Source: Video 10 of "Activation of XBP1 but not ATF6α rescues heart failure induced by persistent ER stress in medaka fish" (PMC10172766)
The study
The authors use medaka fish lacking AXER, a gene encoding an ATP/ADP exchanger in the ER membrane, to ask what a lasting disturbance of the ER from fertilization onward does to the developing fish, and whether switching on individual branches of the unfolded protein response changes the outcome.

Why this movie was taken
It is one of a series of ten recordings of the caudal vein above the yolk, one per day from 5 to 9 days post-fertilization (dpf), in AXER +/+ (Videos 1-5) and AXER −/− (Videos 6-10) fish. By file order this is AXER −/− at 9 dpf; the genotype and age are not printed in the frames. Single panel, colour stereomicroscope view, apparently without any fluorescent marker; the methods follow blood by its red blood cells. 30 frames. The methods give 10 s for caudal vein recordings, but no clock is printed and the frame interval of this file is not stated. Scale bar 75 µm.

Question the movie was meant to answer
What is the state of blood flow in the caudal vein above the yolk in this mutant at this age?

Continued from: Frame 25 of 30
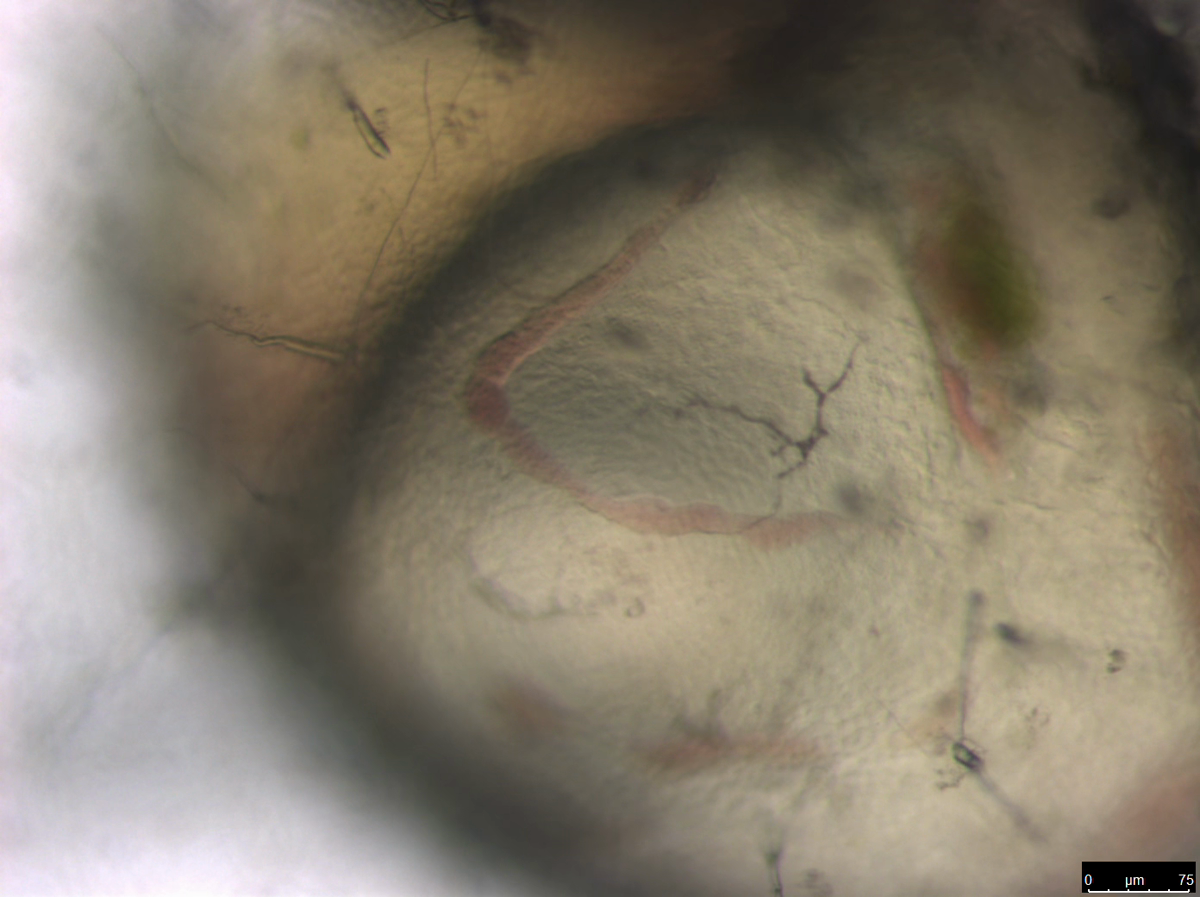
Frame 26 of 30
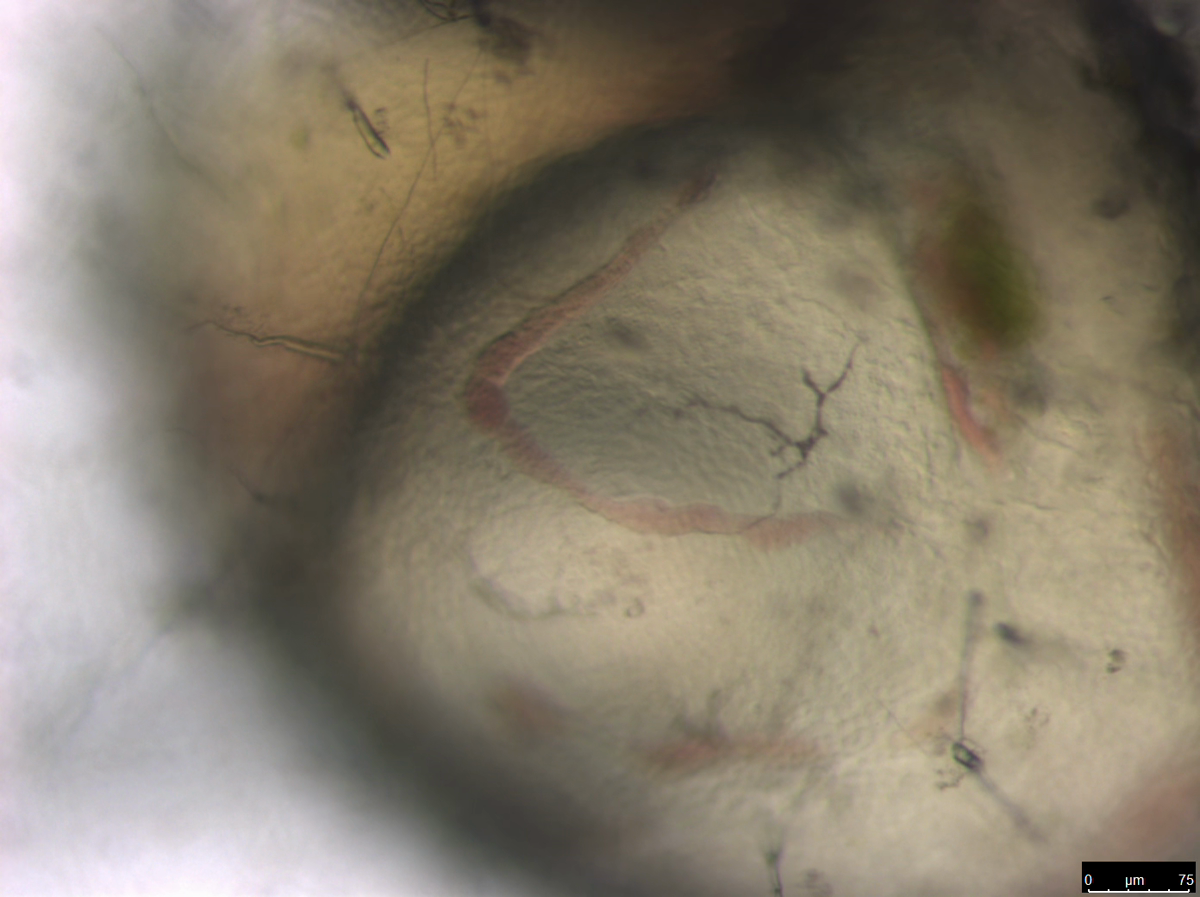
The red cells hold their places, and the vein holds the same amount of blood. The packed bend, the paler stretch beyond it and the scalloped lower limb keep their density and width, and the cell mottling is unchanged.

The margin tissue is also steady in this interval, so the upper limb shows hardly any change. This fits the view that its earlier shading came from movement of the tissue around it.

Nothing here favours hidden fast flow, which would rearrange the cells whether or not the margin moved. The mutant's vein remains open and filled with blood at rest.

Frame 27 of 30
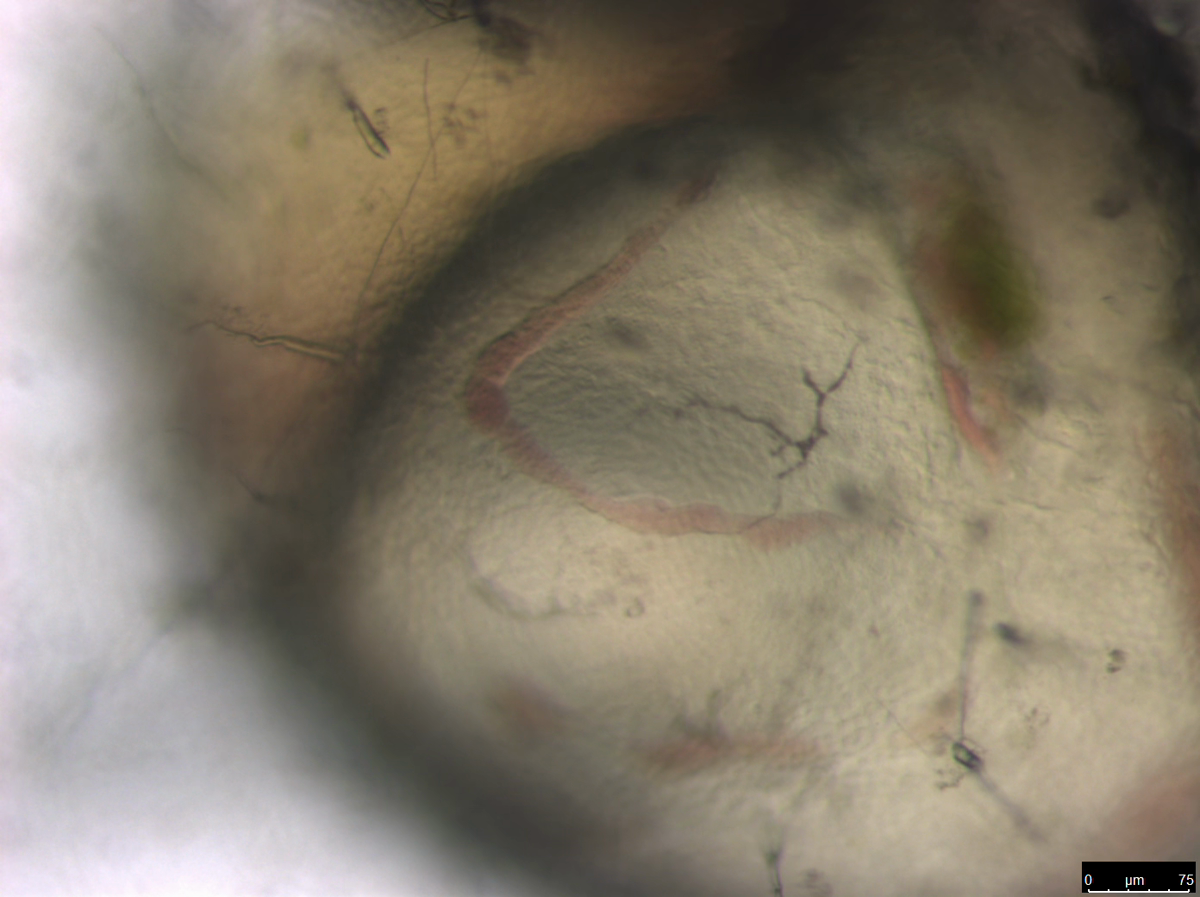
The red cells again do not move, and the vein holds the same amount of blood. The packed bend and scalloped lower limb keep their width and cell pattern. The upper limb, with the pale stretch near the shadowed yolk margin, darkens together with its surroundings as the probable heartbeat passes to its dark phase.

If the limbs form one channel, as they appear to, through-flow would have to pass both, and the cells in both are fixed. The apparent difference between the limbs is therefore a difference in the tissue they cross, not in their blood.

The whole segment behaves as a standing column while the movement at the yolk margin goes on.

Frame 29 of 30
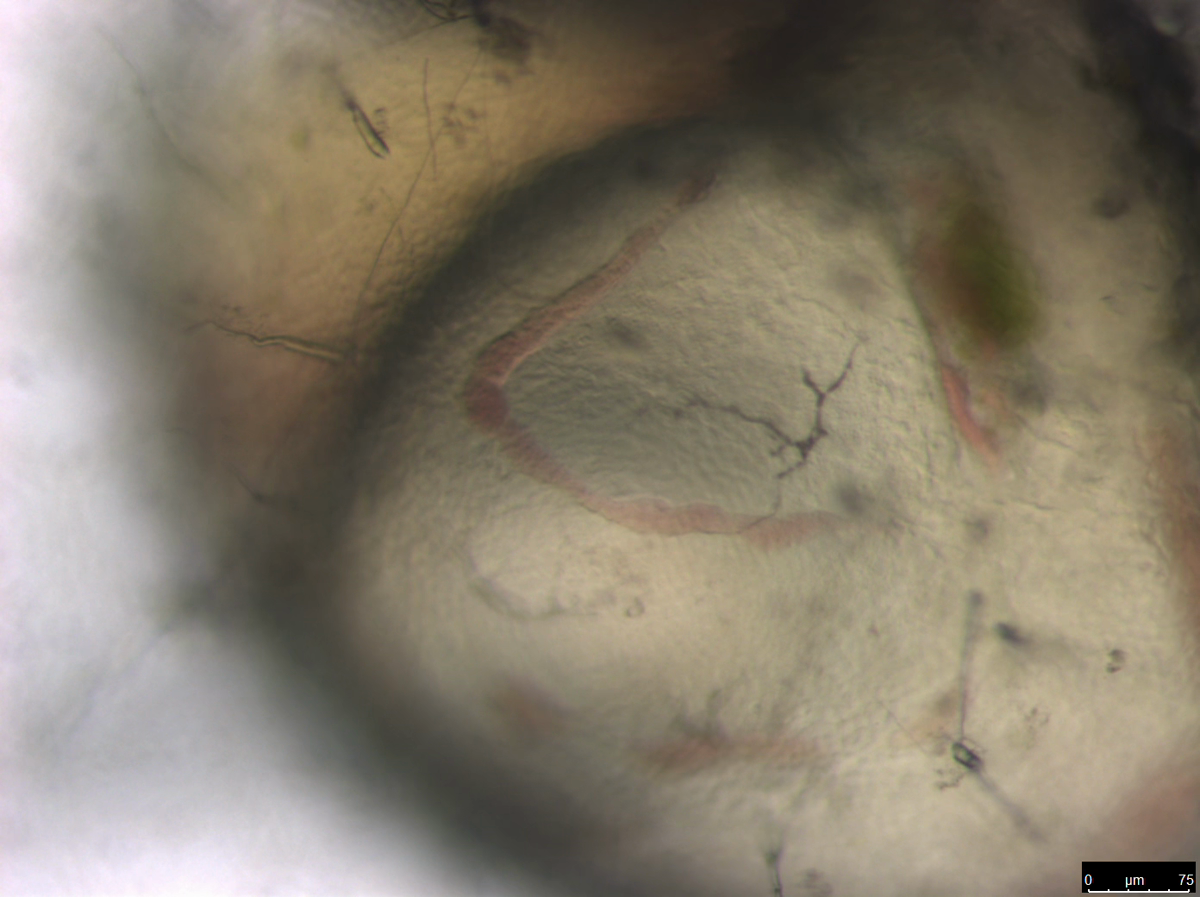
The red cells still have not moved, from the upper limb through the packed bend to the scalloped lower limb. The margin tissue has returned to its bright phase, completing about seven cycles since the first frame.

This rhythm helps where the frame interval is unknown. If it is the heartbeat, the recording spans at least about seven beats, and more if the camera samples too slowly to catch each one. Over that time the red cells shift by no more than about 1 µm, less than the width of one cell and similar to the slight drift of the yolk surface. Normal circulation should replace the contents of the vein many times over so many beats.

Blood in this vein is therefore stopped as far as the recording can show, even though the heart probably still contracts.

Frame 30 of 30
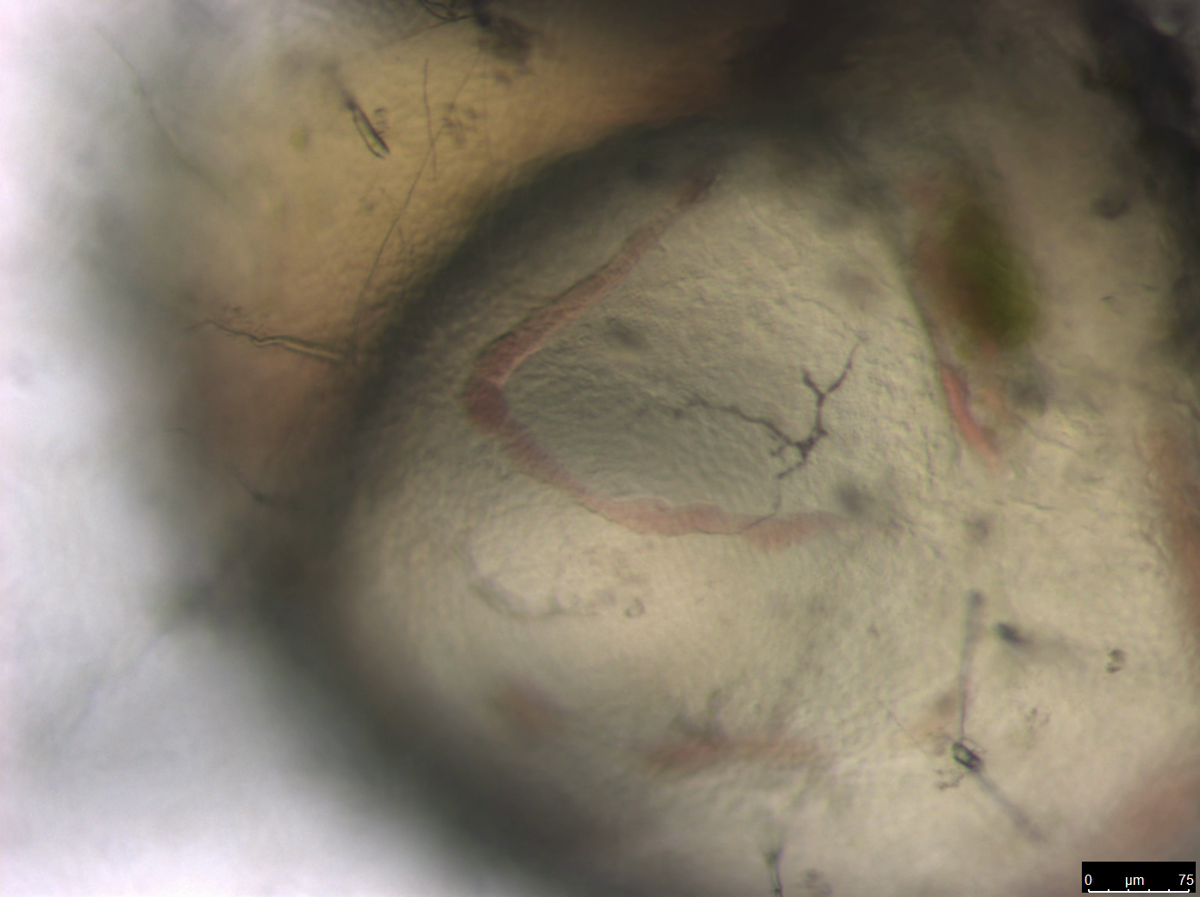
The red cells end the recording in the places where they began it. The column still runs from the upper limb through the packed bend to the scalloped lower limb, and its mottling keeps the pattern it had in the first frame about as well as the bloodless yolk does.

At 9 dpf this fish therefore has red cells and an open vein, but the blood in that vein stands still. The vein shows no collapse, progressive pooling or draining. Losing AXER has not prevented blood or vessel from forming, so the failure lies in keeping blood moving.

A rhythm at the yolk margin, probably the heartbeat, continued through the movie without moving these cells. A heart that contracts but ejects too little, a block elsewhere, or too little circulating fluid could each explain this. The frames do not show which, nor how ER disturbance leads to it.

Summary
In a medaka embryo, the heart drives blood through the body, and the veins over the yolk carry it back. AXER exchanges ATP for ADP across the ER membrane, and its depletion in human cells lowers ER ATP and BiP activity (PMC6113206), so its loss probably reaches the heart, vessels or blood through impaired protein folding or calcium handling. In this reportedly AXER −/− fish at 9 dpf, red cells fill the vein but stand still from frame 1 to frame 30. The mottling made by neighbouring cells keeps its pattern in the upper limb, the packed bend and the lower limb, about as well as the bloodless yolk does, and shifts by no more than about 1 µm, similar to the drift of the yolk surface. The tissue at the shadowed yolk margin brightens and darkens about every four frames, with bright phases near frames 5, 9, 13, 17, 21 and 25. It is probably moved by a heart that still beats. The shading of the upper limb follows this tissue and not its cells.

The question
Blood flow in the vein has stopped, as far as these frames can show. Fast flow does not explain them, because it would scramble the cell pattern. In the AXER +/+ recording at the same age, the pattern in the vein is largely lost from each frame to the next while the yolk stays fixed. In the AXER −/− recording that file order places at 7 dpf, it is lost more slowly, as expected of slower blood. Here it persists in all 30 frames, and other haemoglobin-rich vessels in view keep theirs too. If the margin rhythm is the heartbeat, at least about seven beats pass without moving a cell. The vein is open and filled, so local collapse is not the cause. One fish per recording cannot prove that AXER loss is responsible, and the movie does not show why flow failed.

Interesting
1. The heart probably contracts while venous blood stands still. The rhythm sits at the yolk margin with opposite phase across its edge, and the AXER +/+ recording has a rhythm with nearly the same spacing in frames. Medaka ventricular contraction can deform the yolk's oil droplet (PMC2410249). Confidence is high that the rhythm is real and moderate that it is cardiac. Faster imaging of the heart, with stroke volume and a tracer in the circuit, would separate weak ejection from a block or underfilling.

2. The red cell column is narrower than in the AXER +/+ recording, about 17–22 µm against 26–27 µm, and it turns more sharply, with a dense patch at the bend. The vein may narrow and kink after losing flow, or the fish and sites may simply differ. Confidence in the cause is low. An endothelial reporter followed daily in the same fish would show whether narrowing comes before or after the stop.

3. A pigmented organ beside the body, next to a blood-filled vessel, is probably the gallbladder, whose pigment is visible near hatching in medaka (PMC2410249). If so, some bile was made despite AXER loss, though perhaps before flow stopped. Confidence is moderate for the identity and low for continuing secretion. A bile-flow tracer in both genotypes would test this.

